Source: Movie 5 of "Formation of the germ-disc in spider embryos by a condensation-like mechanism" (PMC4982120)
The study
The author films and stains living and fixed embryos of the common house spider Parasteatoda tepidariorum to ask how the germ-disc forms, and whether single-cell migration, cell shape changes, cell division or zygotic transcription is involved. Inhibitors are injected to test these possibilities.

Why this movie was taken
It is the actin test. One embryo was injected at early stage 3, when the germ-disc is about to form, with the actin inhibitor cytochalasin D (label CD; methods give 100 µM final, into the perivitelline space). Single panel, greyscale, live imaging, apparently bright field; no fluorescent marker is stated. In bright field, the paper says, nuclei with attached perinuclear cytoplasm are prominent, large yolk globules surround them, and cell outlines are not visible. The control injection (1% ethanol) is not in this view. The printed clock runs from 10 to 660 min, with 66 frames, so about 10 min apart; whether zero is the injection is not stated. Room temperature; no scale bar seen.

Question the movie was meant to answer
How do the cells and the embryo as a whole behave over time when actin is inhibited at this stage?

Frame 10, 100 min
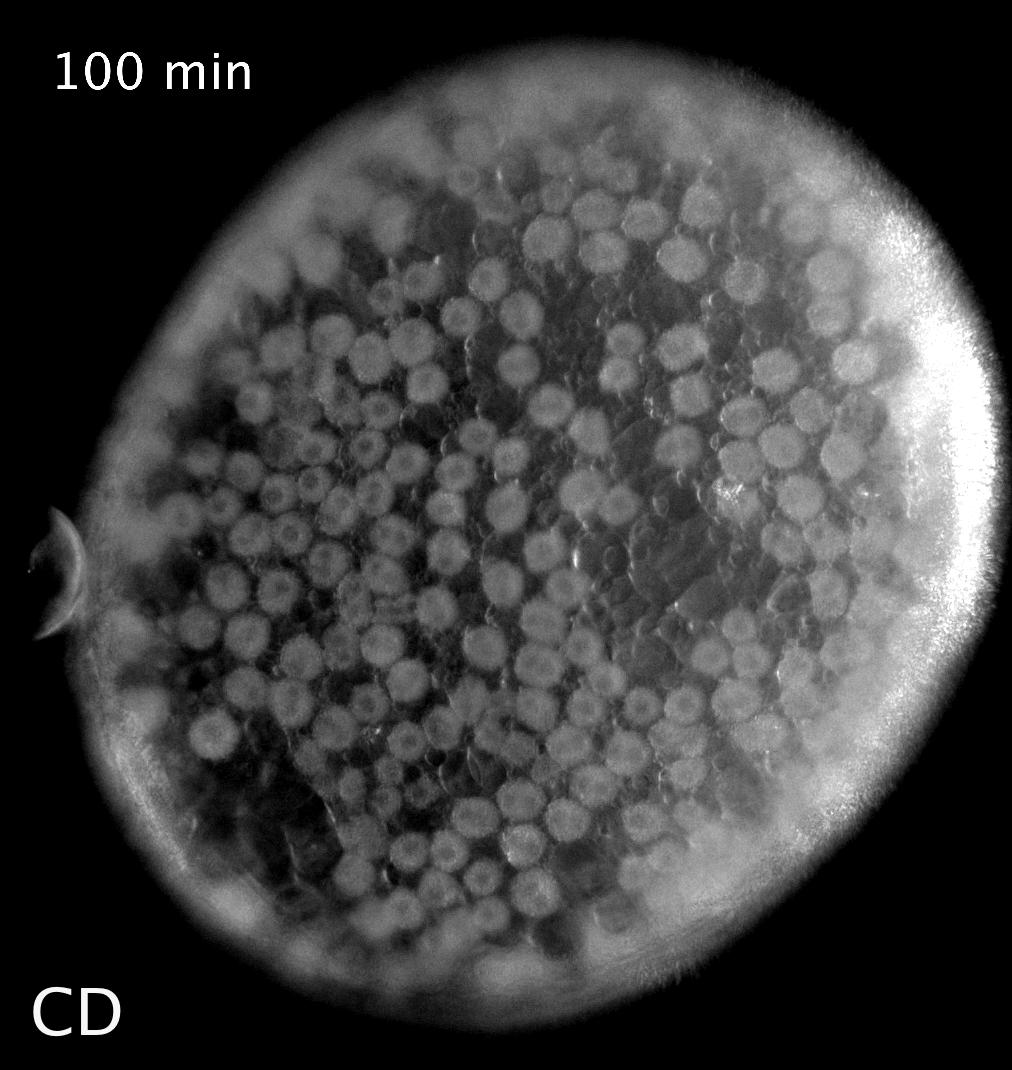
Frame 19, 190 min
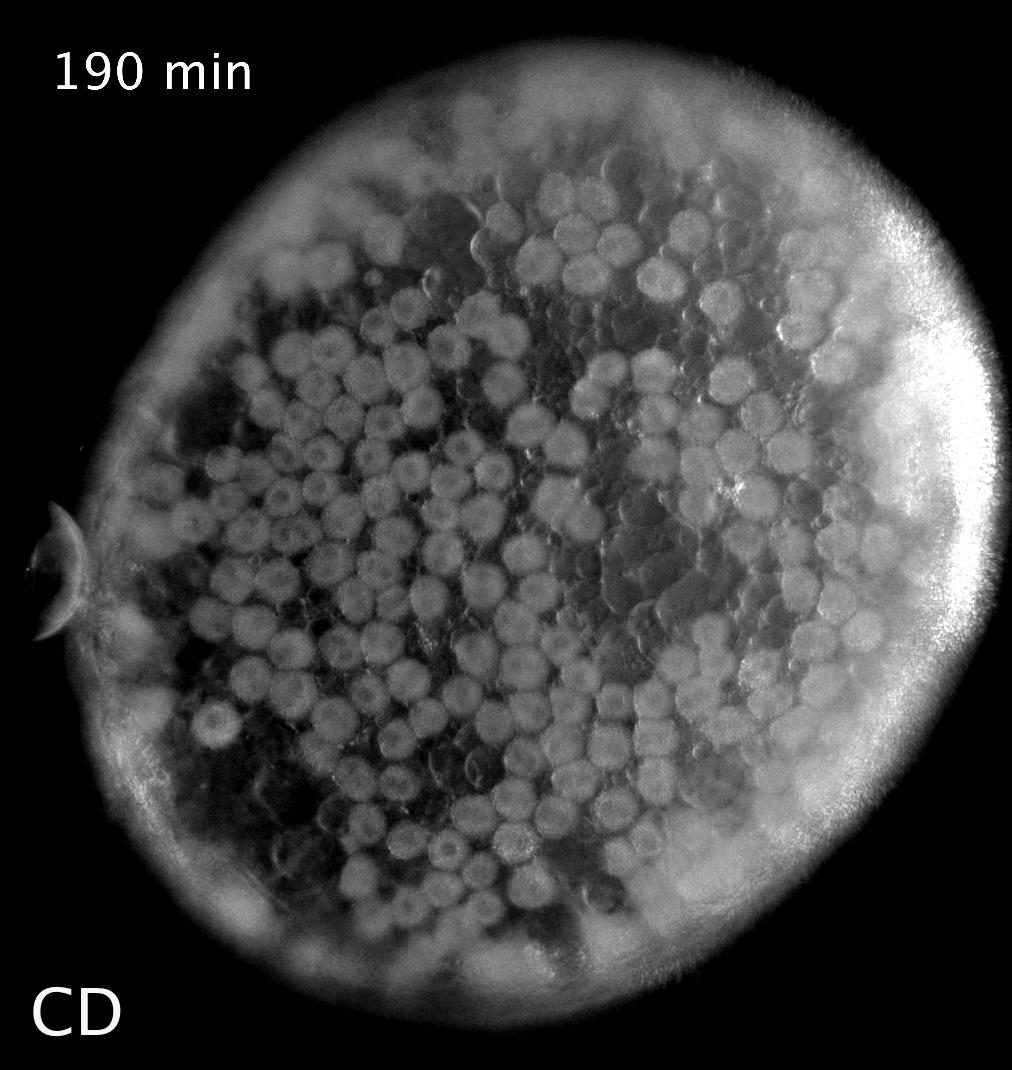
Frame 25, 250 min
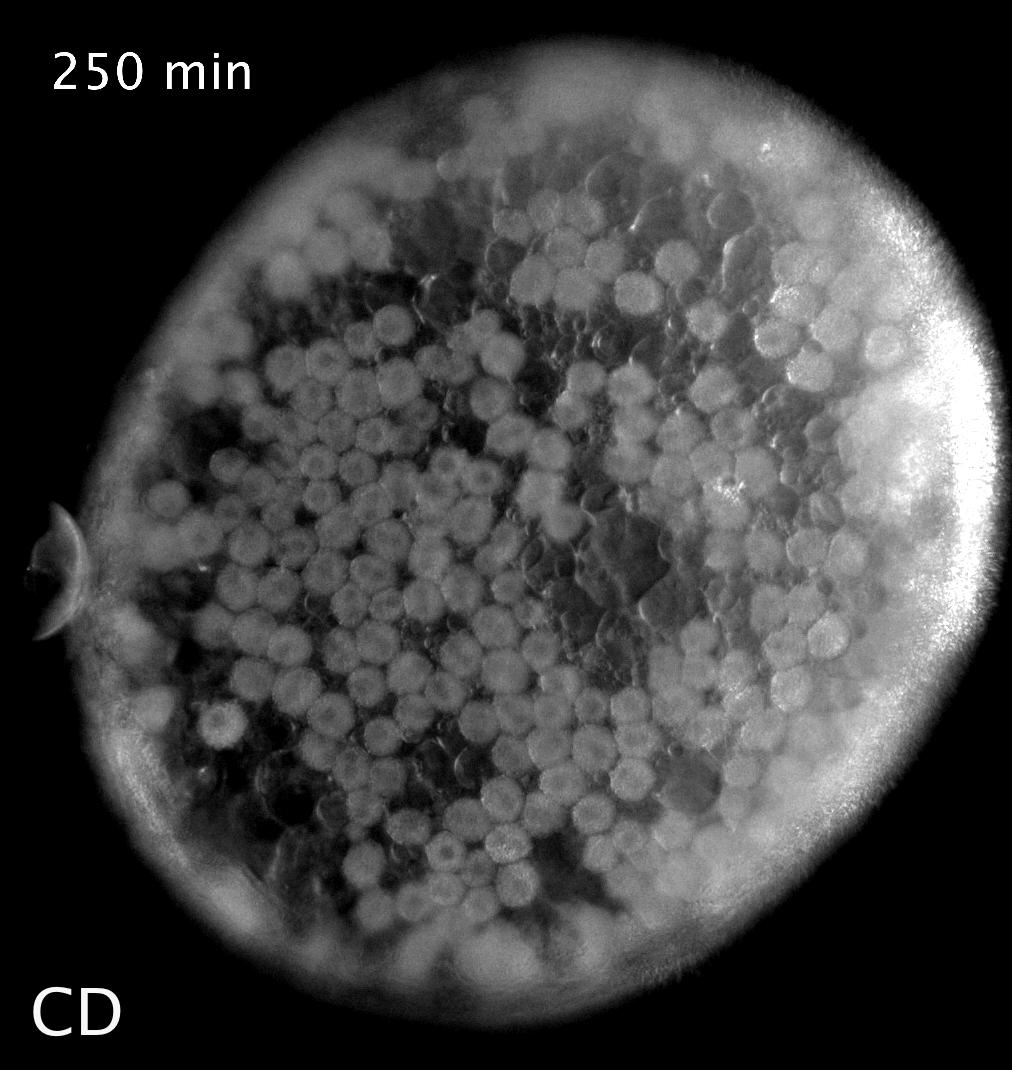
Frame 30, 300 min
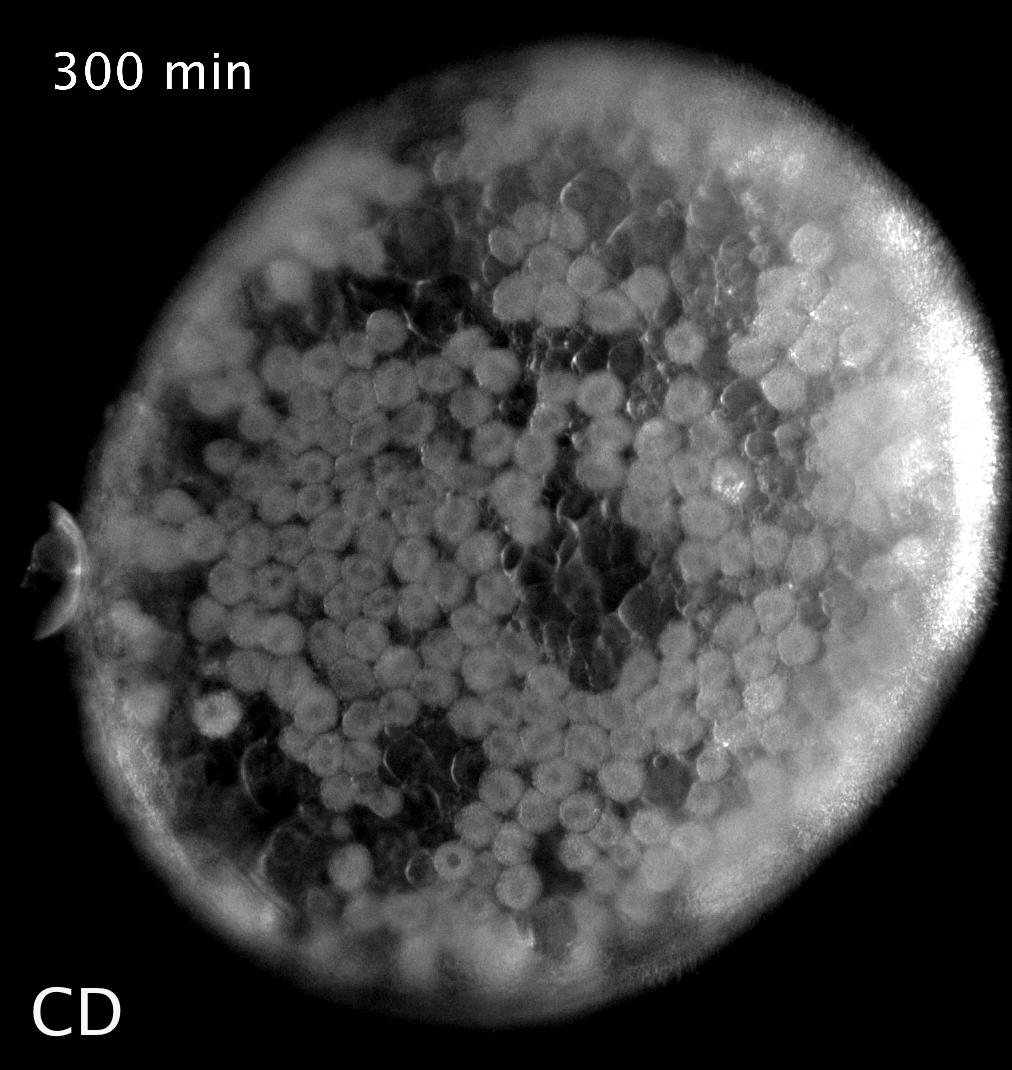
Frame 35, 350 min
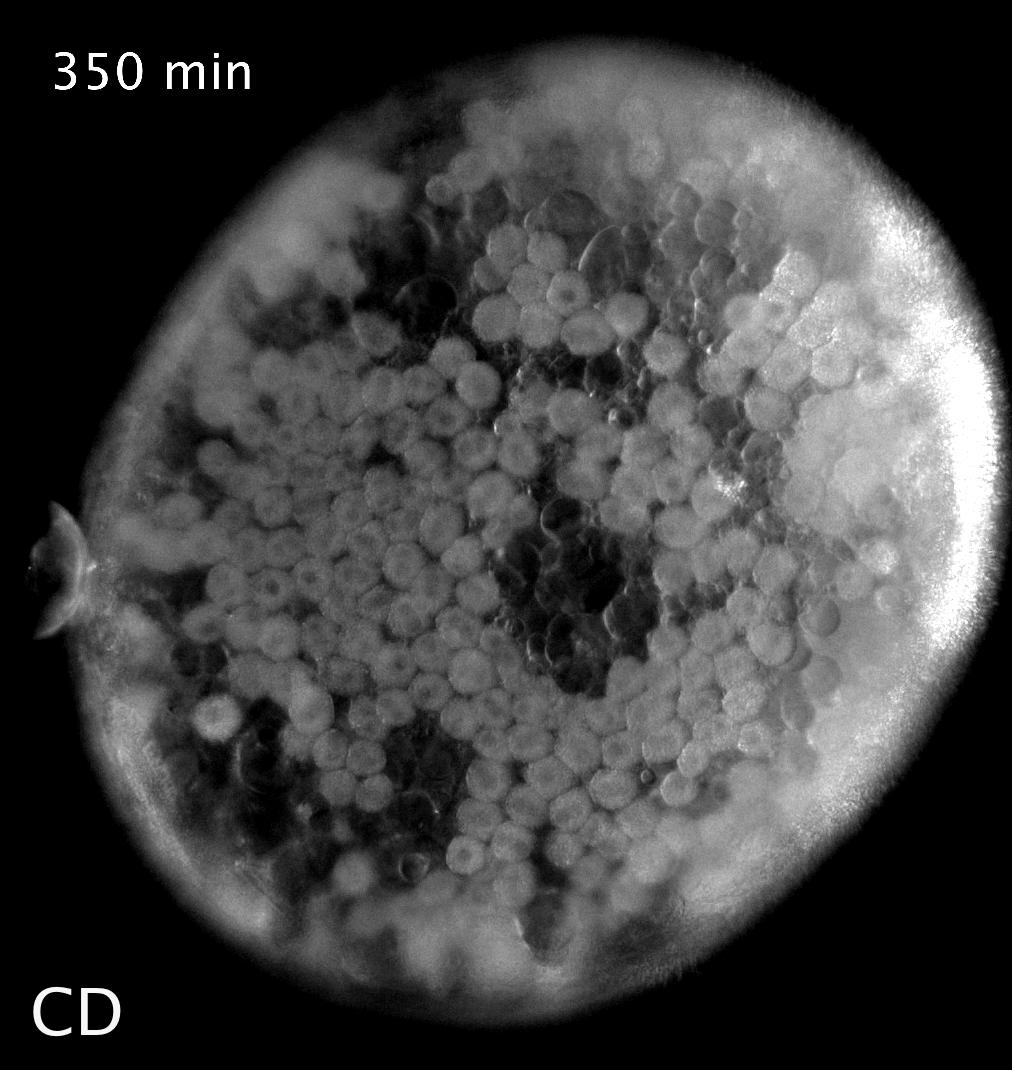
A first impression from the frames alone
The cell layer keeps condensing for about nine hours despite cytochalasin D, without closing. Frames: from about 100 min sparse-side islands move steadily toward the dense region, which hardly shifts, and neighbours mostly keep their order. Yolk is uncovered behind them, yet gaps remain at 660 min. Established knowledge: cytochalasin D caps barbed ends and often leaves older or cross-linked filaments in place. Inference: a graded, collective shortening survives a treatment that blocks daughter separation, so the two may need different amounts or pools of actin. The pull could be residual cortical actomyosin, passive yolk flow, or a pressure or volume change under the shell.

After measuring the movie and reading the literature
Drugged spider embryo still gathers its cells, incompletely
In one spider embryo given an actin-blocking drug, the surface cells still drew closer together for hours, keeping their neighbours while the egg contents slowly turned, but the sheet tore and no germ-disc formed; what pulls them is unknown.

What cannot be tested comes first: there is one cytochalasin embryo, one dose, no ethanol movie, no view of the far side and no actin or myosin stain after the drug. Cause is therefore open.

A spider egg at early stage 3 is about to gather most of its surface cells into a disc. The author reports that the drugged embryo clusters into islets, tears, leaks yolk, fails to divide its cells and makes no disc. The first reader added that the layer keeps drawing together for hours. Much of that holds.

Median speed climbs from 8 to nearly 20 px/h by 300-530 min, then falls to 11, while the shell scar stays still. Displacement is graded, and cells converge along both image axes in all six windows to 600 min (40-98 cells each). Neighbours stay neighbours: 90% of links among 33 cells last 300 minutes against 12% by chance, though about three in ten pairs lengthen. A central patch ends at 0.56 of its area, a wider one at 0.71.

Some measurements go the other way. Total dark area falls instead of rising, so 'yolk is uncovered' is true of local holes only. Mean spacing of detected cells does not fall overall, though detection worsens. A rigid turn of about 18 degrees explains much of the motion; untreated embryos turn too.

Direction also needs correcting. The still, dense side is the injection side; the author marks the disc centre at the opposite side. Yet measured from a bright cluster entering from the right, 177 of 200 tracers approach at 400-660 min. This drops to 163 of 200 at 460-660, and 56% in one band. The tracers share one flow field, the left ones lie in a blurred zone, and the cluster's identity is inferred.

Comparison helps in part. Untreated Movie 1 contracts and turns more; the alpha-amanitin embryo, which makes no disc, does almost neither. The water control was too small to give a reliable rate.

The best reading, about 45%, is weakened condensation in a tearing sheet plus the normal turn. Recoil of a torn sheet remains strong at about 30%; flow to the wound is not excluded. Clusters and gaps are in the paper; in the parts read, ordered, graded, hours-long motion is not. 'Blocked' might be 'weakened and torn'. Deciding test: whole-egg tracking of several treated and ethanol embryos with the disc centre marked, F-actin and phospho-myosin stains, and a myosin or Rho-kinase inhibitor.

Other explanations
1. Passive recoil of a torn, tense sheet, with yolk pushing into holes. FOR: holes at many sites, patchy shrinkage (triangles from strong contraction to 1.6-fold expansion), about 30% of pairs lengthen, author's reading is breakdown. AGAINST: speed rises until about 530 min, unlike simple recoil; a slowly spreading tear could still do this. About 30%, may coexist.
2. Rigid turn only. FOR: 42-73% of squared motion after 100 min. AGAINST: speed keeps growing to the right, convergence on both axes, pairs shorten. Rejected as sole cause, accepted as a component.
3. Flow towards the injection wound or a local drug gradient. FOR: scar lies at the still, crowded left. AGAINST: area loss only 1.4%; the water control also drifts leftward late. Not excluded, about 15%.
4. Cytoplasm moving inside still, multinucleate cells; outlines are invisible. AGAINST: coherent displacements up to about 140 px in 300 min. About 10%.
5. Stage drift or display artefact: excluded.

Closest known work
Nearest opened: PMC4982120, the source itself: same embryo, same clustering, gaps and failed division. Left as new: only that the clustering is ordered, graded and long-lasting, has a measured direction, and includes a turn of the contents.
- Parhyale clustering after cytochalasin D: same effect in another animal, known only from the source's sentence; the original was not found or read.
- PMC7128004 (opened by search terms): tarantula egg contraction and contracting cortical fields; no cytochalasin passage returned.
- PMC9535882 (opened by search terms): eggs needled to stop embryos rotating, so turning is natural; no actin inhibition returned.
- PMC9574639 (opened by search terms): only cites the source.
- PMC8896829 (abstract only): fly mesoderm folding stops needing actomyosin after a transition; different tissue and inhibitor.

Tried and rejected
Rejected: stage drift, pure rigid turn, large volume loss. Uninformative or against: cell spacing (no overall fall, detection drops); total dark area and gap mask (both fall); shell granule position (unstable peak search); water-control contraction (erratic at low resolution); backtracking the cluster before 400 min (stalls in the saturated rim). First control-flow run returned nothing. Colchicine was judged by eye only.

